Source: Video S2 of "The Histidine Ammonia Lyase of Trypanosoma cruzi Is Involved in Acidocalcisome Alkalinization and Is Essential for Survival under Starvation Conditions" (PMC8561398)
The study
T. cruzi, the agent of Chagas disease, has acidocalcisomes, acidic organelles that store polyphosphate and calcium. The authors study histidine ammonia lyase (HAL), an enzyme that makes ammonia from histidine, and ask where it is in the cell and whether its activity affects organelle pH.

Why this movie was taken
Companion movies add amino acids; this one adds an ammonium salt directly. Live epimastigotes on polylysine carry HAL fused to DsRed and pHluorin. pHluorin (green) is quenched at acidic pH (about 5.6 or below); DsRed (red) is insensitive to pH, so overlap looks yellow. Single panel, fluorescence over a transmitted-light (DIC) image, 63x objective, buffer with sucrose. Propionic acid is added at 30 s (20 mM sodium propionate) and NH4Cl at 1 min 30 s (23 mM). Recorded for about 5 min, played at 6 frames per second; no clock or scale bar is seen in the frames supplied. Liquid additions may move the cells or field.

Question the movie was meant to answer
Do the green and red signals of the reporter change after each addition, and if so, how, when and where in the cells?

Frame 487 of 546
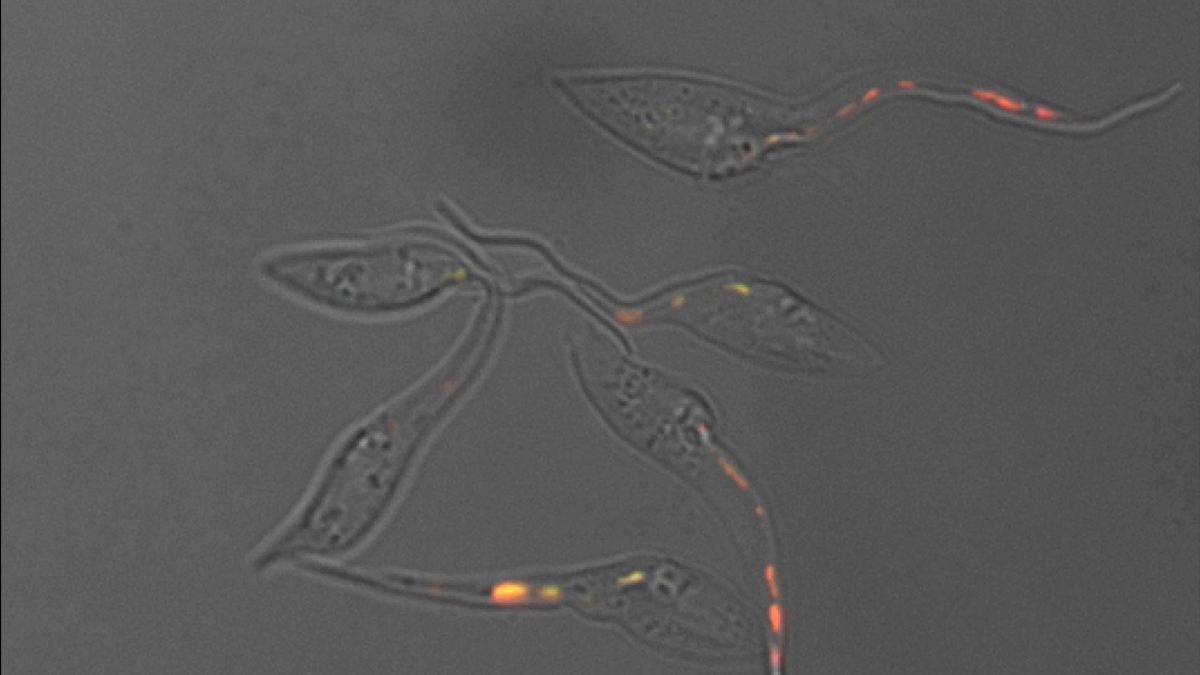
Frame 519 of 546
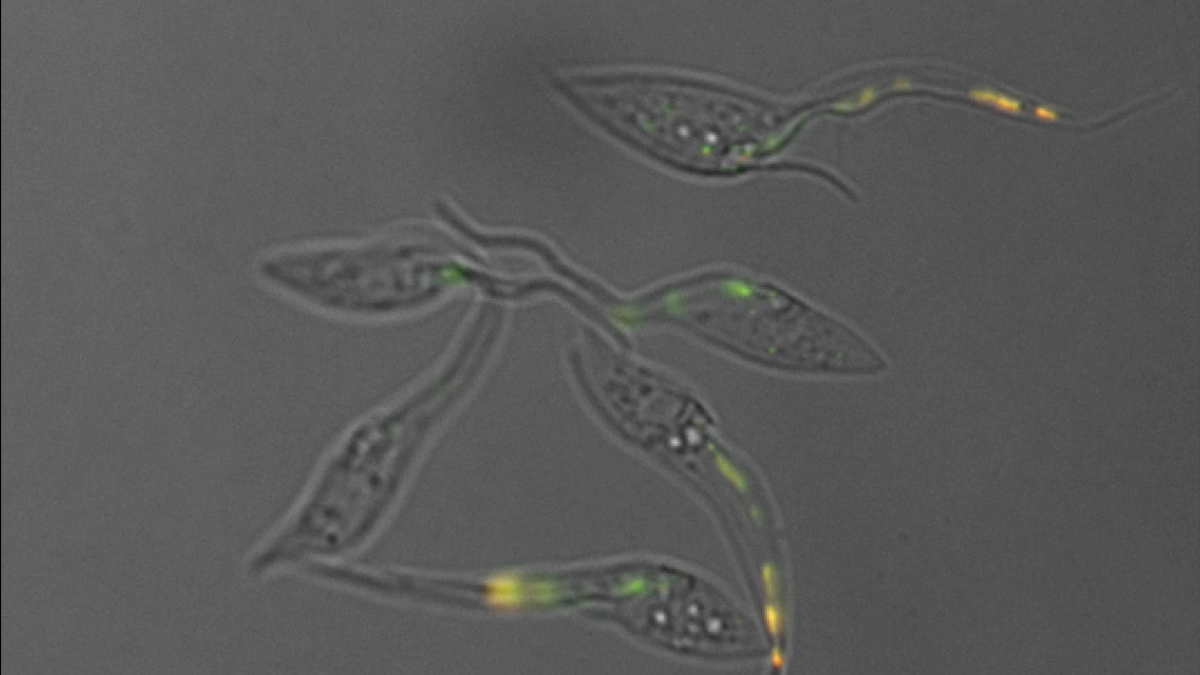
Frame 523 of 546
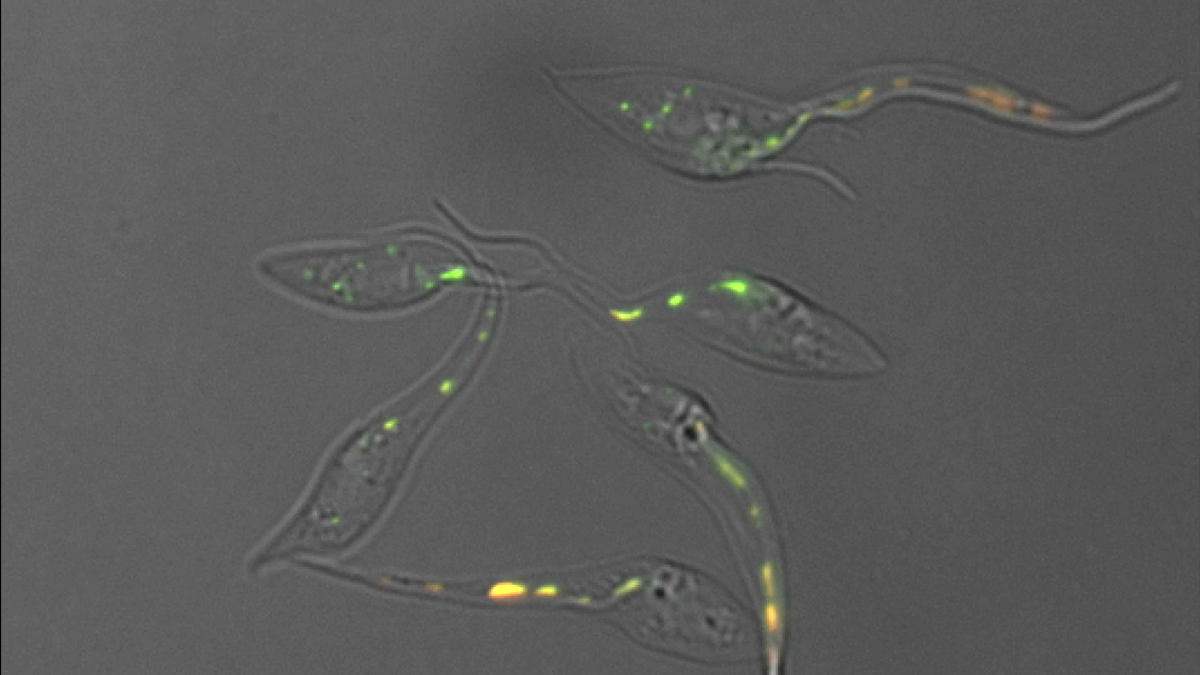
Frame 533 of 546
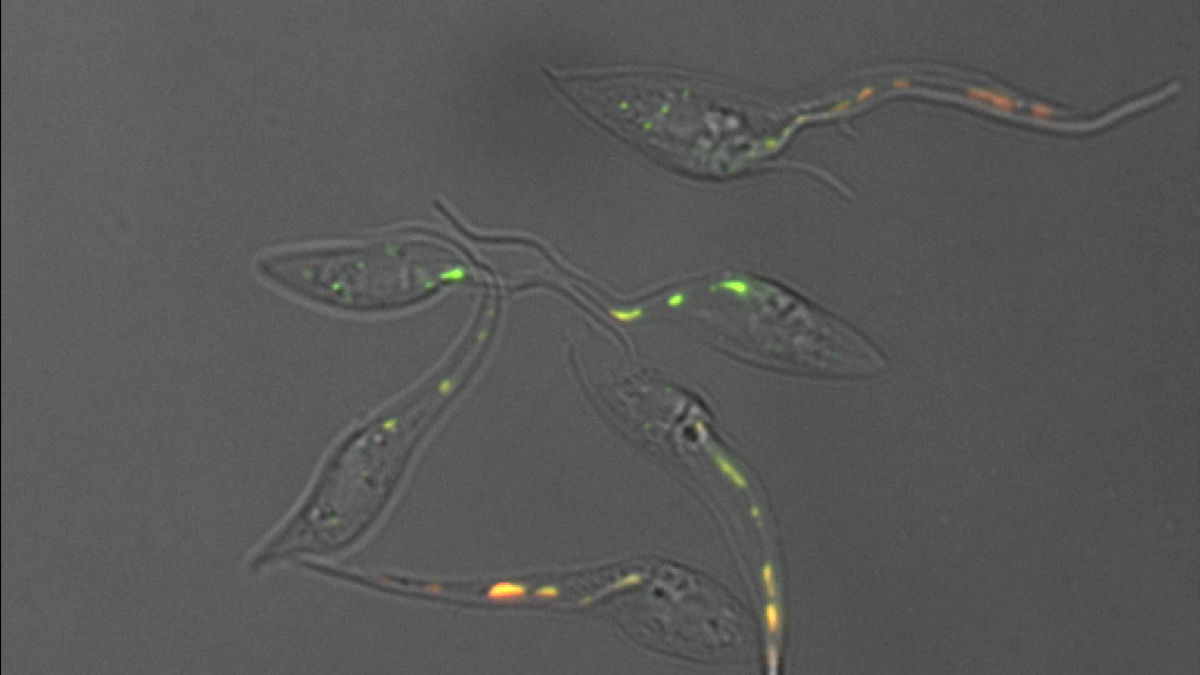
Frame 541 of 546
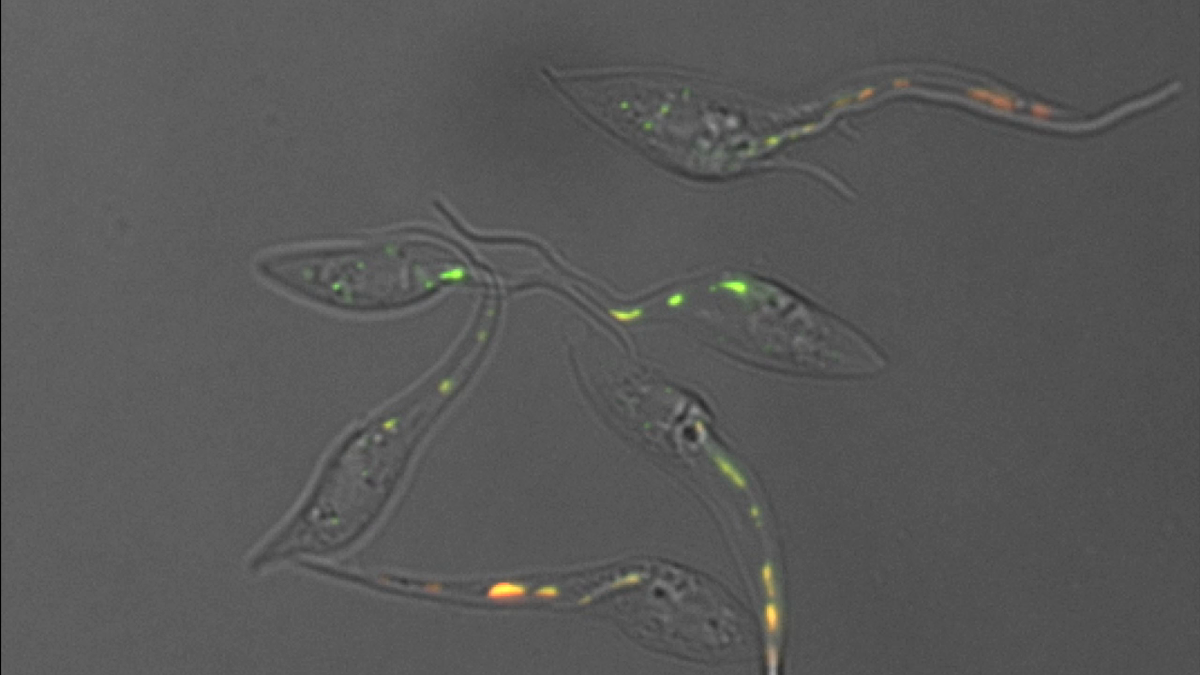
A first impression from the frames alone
The alkaline step reveals small pHluorin-positive, DsRed-poor compartments in the cell bodies. Frames: small pHluorin spots appear or become much clearer in the cell bodies at 519 to 525 and are still seen at 541. The right-hand and central cells show little or no comparable signal there at rest; the left-hand upper and uppermost cells already have faint spots. DsRed is weak or invisible in them even at 443, when DsRed dominates the other organelles. Knowledge: pHluorin is dark when acidic, and DsRed matures slowly. Inference: these may be stores that are fully quenched at rest, or young compartments or transport vesicles holding fusion whose DsRed has not matured. HAL would then be more widespread than the DsRed pattern suggests. The changed focal plane is the main alternative.

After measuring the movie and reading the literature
Ammonium brightens enzyme-bearing spots in parasite cell bodies
After an ammonium salt is added, small acid-sensitive reporter spots in the parasite bodies light up; 16 of the 20 counted were already visible before treatment, and the paper already treats such spots as its acidic calcium stores.

The test that would decide the stronger claim cannot be run: no resting image of the right cell lies in the plane where its spots are sharpest, and there are no z-stacks, raw channels or markers. What the movie does show is mostly already reported.

HAL-DsRed-pHluorin marks large organelles towards the flagellar end and smaller spots in the cell body. I counted 20 body spots in six cells after ammonium. Sixteen had been visible at rest, 18 were lost in acid, and 19 ended brighter than late rest; one left-upper spot did not. Left-upper spots averaged 8.8 at late rest, 0.1 in acid and 26.7 at 523. An empty background box gave none. For most spots, then, ammonium relights what was already there.

Four of 20 had no resting counterpart: two in the right cell, one central, one left-upper. The left-upper one is the clearest (0.6 to 17.8); the right-cell pair is near the detection floor. Focus alone does not explain the step from acid to ammonium, because frames 471 and 479 match 519 in transmitted light (r = 0.82 and 0.77) and have no right-cell spots. But the brightest right spot changes six-fold between 519 and 523, so resting darkness remains untested.

The spots are not a DsRed-free class. Fifteen of the 16 resting spots were red at rest, although only 6 of 20 were red in acid and none of the four new ones was red before ammonium. Red:green is lower than in flagellar-end organelles from frame 1. That leaves a small real difference possible. Red faded 38% before the acid response, and spot red rose with green, which pH-insensitive DsRed should not do, so the ratio is unreliable. Immature DsRed, cleavage and full quenching are mechanisms without a test here.

The other movies agree on brightening. In S1 one cell went from 7 spots to 2 in acid and 6 after histidine; spots in a second cell did not return at the same threshold. In S3 body green rose strongly after histidine, with a small creep after glutamate; S4 shows a slight rise before the cells burst.

The paper states that HAL in acidocalcisomes was 'more apparent' after histidine or ammonium and cites this movie. Fig. 4C arrows body spots in both channels, and Fig. 1 shows HAL puncta across the body. What remains is four faint-at-best resting absences and an unproven colour difference.

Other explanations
1. Focal plane alone. For: the right cell's brightest spot changes six-fold between 519 and 523; no resting image matches the 519 plane. Against: 471/479 match 519 yet read 0; 515 matches 541 yet reads 0. About 10% as the cause of the acid-to-NH4Cl step; likely to contribute to rest-versus-NH4Cl contrast. Untested for rest.

2. Stores fully quenched at rest. For: 4 of 20 spots without resting signal, including a left upper one whose neighbours were visible. Against: 16 of 20 were visible at rest; planes differ (left upper DIC 427 versus 541 r = 0.64); dim colour is clipped to zero by the codec. About 25% for some of those 4.

3. Young compartments or transport vesicles with immature DsRed. For: lower R/G from frame 1; the 4 new spots had no red at rest or in acid. Against: 15 of 16 resting spots were red at rest; Fig. 4C shows red body spots in S1; the left upper and central new spots gain red (6.2, 2.7) when green rises, within seconds to minutes, which maturation would not do. Nothing reports age. About 7%.

4. Cleavage separating pHluorin from DsRed. For: Fig. 4B shows additional lower bands. Against: that anti-HAL blot does not test free pHluorin. About 5%, untested.

5. Noise or compression. Against: 0 background detections; spots recur in several distinct images. May apply to the two right-cell spots at 523-541 (3.7-6.0).

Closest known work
Nearest, opened: PMC8561398 (source). Same movie, same reading that HAL in acidocalcisomes becomes more apparent with NH4Cl. Left over as unreported: 4 of 20 spots with no resting signal, and lower R/G in body spots; neither is established as biology.

PMC4207750 (passages opened): pHluorin-mKate2-LC3 in mammalian cells; NH4Cl and chloroquine increase double-positive puncta. Same tandem logic; differs in organelle, organism and 4 h treatment.

Search abstracts only, not opened: PMC11537032 (T. brucei acidocalcisome proteins), PMC12077218 (acidocalcisome review), PMC6548237 (tandem timers, protein age). Searches returned no paper on unequal tandem ratio among T. cruzi stores.

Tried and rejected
- Averaging 12 early and 12 late resting images to recover right-cell spots: none found, though the measure found spots in three other cells.
- Frame 435 as a resting image in the 519 plane: rejected, right-cell DIC r 0.17.
- First registration failed; replaced by cross-correlation of organelles.
- S1 red/green as proof of DsRed poverty: R/G falls 0.70 to 0.39 from frame 1 to 120 as green rises and red fades; no separate class shown.
- S1 'mid' box: no detections at any time; S1 'top' box lost its 2 detections in acid and none returned at this threshold, partly against the repeat.
- S3 glutamate as a clean negative: not clean, small creeping rise.

